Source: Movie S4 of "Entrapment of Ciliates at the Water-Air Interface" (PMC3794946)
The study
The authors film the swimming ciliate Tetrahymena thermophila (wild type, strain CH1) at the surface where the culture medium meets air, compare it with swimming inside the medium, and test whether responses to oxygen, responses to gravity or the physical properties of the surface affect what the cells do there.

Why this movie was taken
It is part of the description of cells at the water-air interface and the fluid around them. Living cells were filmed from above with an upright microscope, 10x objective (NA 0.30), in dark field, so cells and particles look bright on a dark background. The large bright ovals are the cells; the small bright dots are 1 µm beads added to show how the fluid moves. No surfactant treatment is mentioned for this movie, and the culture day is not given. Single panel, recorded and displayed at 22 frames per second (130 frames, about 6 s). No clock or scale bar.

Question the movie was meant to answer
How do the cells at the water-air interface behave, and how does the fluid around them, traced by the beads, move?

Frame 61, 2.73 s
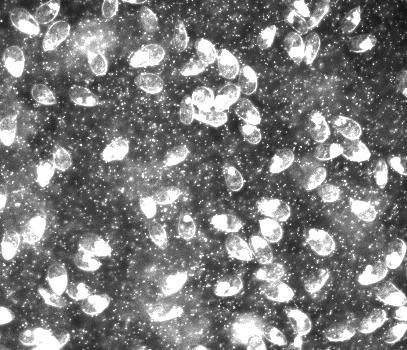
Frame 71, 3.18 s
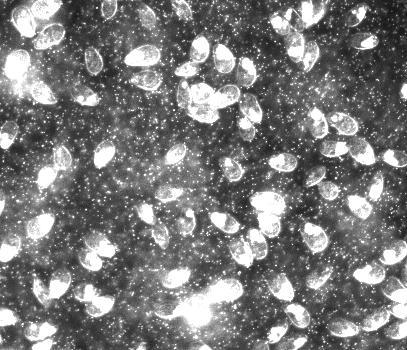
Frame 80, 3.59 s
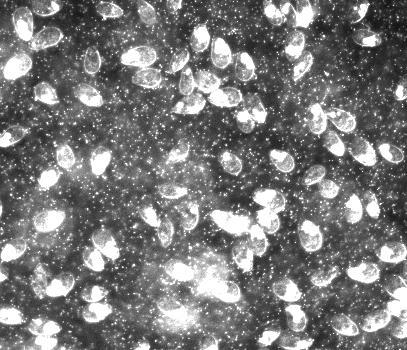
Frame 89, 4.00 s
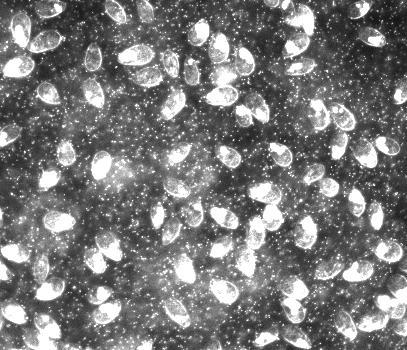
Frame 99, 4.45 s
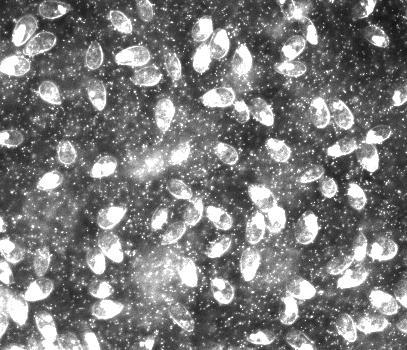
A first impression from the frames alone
One stationary cell appears to reverse its turning sense twice without leaving its place. Seen: the cell holds a nearly constant heading until about 3 s. It then swings clockwise by roughly 50-60° until about 3.7 s, drifts back counterclockwise by roughly 30-40° until about 4.8 s, and turns clockwise again to the end. Inference: turning sense may not be a fixed property of a cell. It could depend on tilt, contact angle or ciliary beat, giving switching or slow oscillation. A narrow neighbour lies close during the first swing and moves away during the reversal, so hydrodynamic coupling is the main alternative.

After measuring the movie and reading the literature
A surface-trapped cell twice changes its turning direction
One slow-moving Tetrahymena at the water surface turned clockwise as another cell slid past it, turned partly back as that cell left, and then turned clockwise again; the neighbour may have caused this, but counting similar approaches in the same movie did not confirm that neighbours cause backward turns.

Tetrahymena trapped under the air-water surface swim slowly and keep turning. The first reader singled out one cell that seemed to change turning sense twice, alone and in place.

The heading sequence is real. Separate ellipse fits agree: about -32° until 2.8 s, clockwise to about -93° at 3.7 s, counterclockwise to about -62° by 4.8 s, then clockwise to about -95° at the end, with 3.5° scatter. But the cell travels about 1.7 body lengths and always has something within one body length. Its outline narrows by about a fifth around the first swing, so it also rolls or tilts somewhat.

I tested whether neighbours cause such backward turning, and the general answer was no. Over 19 approaches in 21 checked cells, counterclockwise turning was not more common than in time-shifted tracks (p = 0.47). Turning speed of either sign rose slightly (p = 0.036, uncorrected). The test is weak, because blurred cells count as neighbours and events within a cell are not independent.

In this one cell, timing still favours a neighbour. A narrow cell comes within 3-4 px as the clockwise swing peaks; the two axes become roughly parallel; and the return happens as it slides behind the target's rear. The last swing takes place beside two cells 6-9 px away, but they were there before it began. That is one clear pass in one cell, and it shows coincidence, not cause.

The wider pattern is that 18 of 21 checked cells turned net clockwise as displayed, and 1 counterclockwise. The most isolated cell turned about 179° clockwise without reversing. Counterclockwise episodes over 20° occurred in 7 of 21 cells, so the target is not unique. One of those, cell 16, turned back 33° with nothing bright nearer than 21 px, which argues against close neighbours being required. Neighbour disturbance therefore leads only narrowly over intrinsic fluctuation.

Repetition in other movies was not testable: S1 tracks were unreliable and S3 was only viewed.

All five figures were viewed. The text says cells change orientation and obstruct one another, but neither text passages nor figures give turning sense or reversals. The nearest opened work turns Tetrahymena by walls or describes helical swimming in bulk. What remains new is small: a measured wobble in one cell, and a clockwise bias in one six-second movie whose mirroring is unknown. A longer dilute recording would decide whether either holds.

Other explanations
1. Intrinsic fluctuation of turning (beat, tilt or contact angle), about 35%. For: cell 16 (1 of 7 episodes away from neighbours), and no excess of counterclockwise turning after 19 approaches. Against: the two most isolated cells, 9 and 11, show no counterclockwise episode over 20°, and the target's fastest turn coincides with closest approach. Beat and tilt cannot be measured here.
2. Body roll or tilt of a lopsided cell altering the fitted outline, about 12% as main cause. For: half-width falls 23%. Against: the bright front itself visibly swings and returns; its lateral offset changes only 0 to about 0.13 half-widths.
3. Tracking artefact or swap, under 3% for the target: eight fitted runs agree, and a further re-track agrees within 3° rms. The method does fail on other cells: 13 of 34 re-tracked cells failed the check.
4. Rotation of the whole field: bead flow not measured; unlikely as main cause because other cells turn differently at the same time.

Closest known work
Nearest opened: PMC3794946, the same movie; it reports orientation change and obstruction by other cells in general. Left as new: the measured reversals in this cell and the turning sense of 18 of 21 checked cells.
PMC5832702 (opened, passages): T. thermophila turns by hydrodynamic torque near plates; same species and passive turning, but walls, and trajectories with cell-cell collisions were excluded.
PMC8531007 (opened, passages): right-handed helical swimming of T. thermophila in bulk; a handed motion, not surface turning.
PMC8622496 (opened, passages): T. pyriformis accumulates at air-liquid and solid surfaces; no turning sense in passages read.
PMC5822344 (abstract only, not opened): bacteria circle with a preferred sense at an air-liquid interface.
PMC10206458 (abstract only, not opened): Paramecium scatters passively or by avoiding reaction at pillars.

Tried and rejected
Global-threshold segmentation: merged the cell with haze before f84. First population count, 28 of 34 clockwise: replaced by 18 of 21 after re-tracking every cell and dropping 13 that disagreed. Cell 9's apparent reversal in a check: a fit to its bright spot, removed on re-tracking. Cell 30: only the bright half was fitted. S1 tracks: swaps and polarity flips. Neighbour hypothesis as a general cause of counterclockwise turning: not supported over 19 approaches, p = 0.47. The gap measure counts blurred cells and haze as neighbours, events within a cell are not independent, and one-body-size passes like the target's are few, so this null result is weak for that specific case.

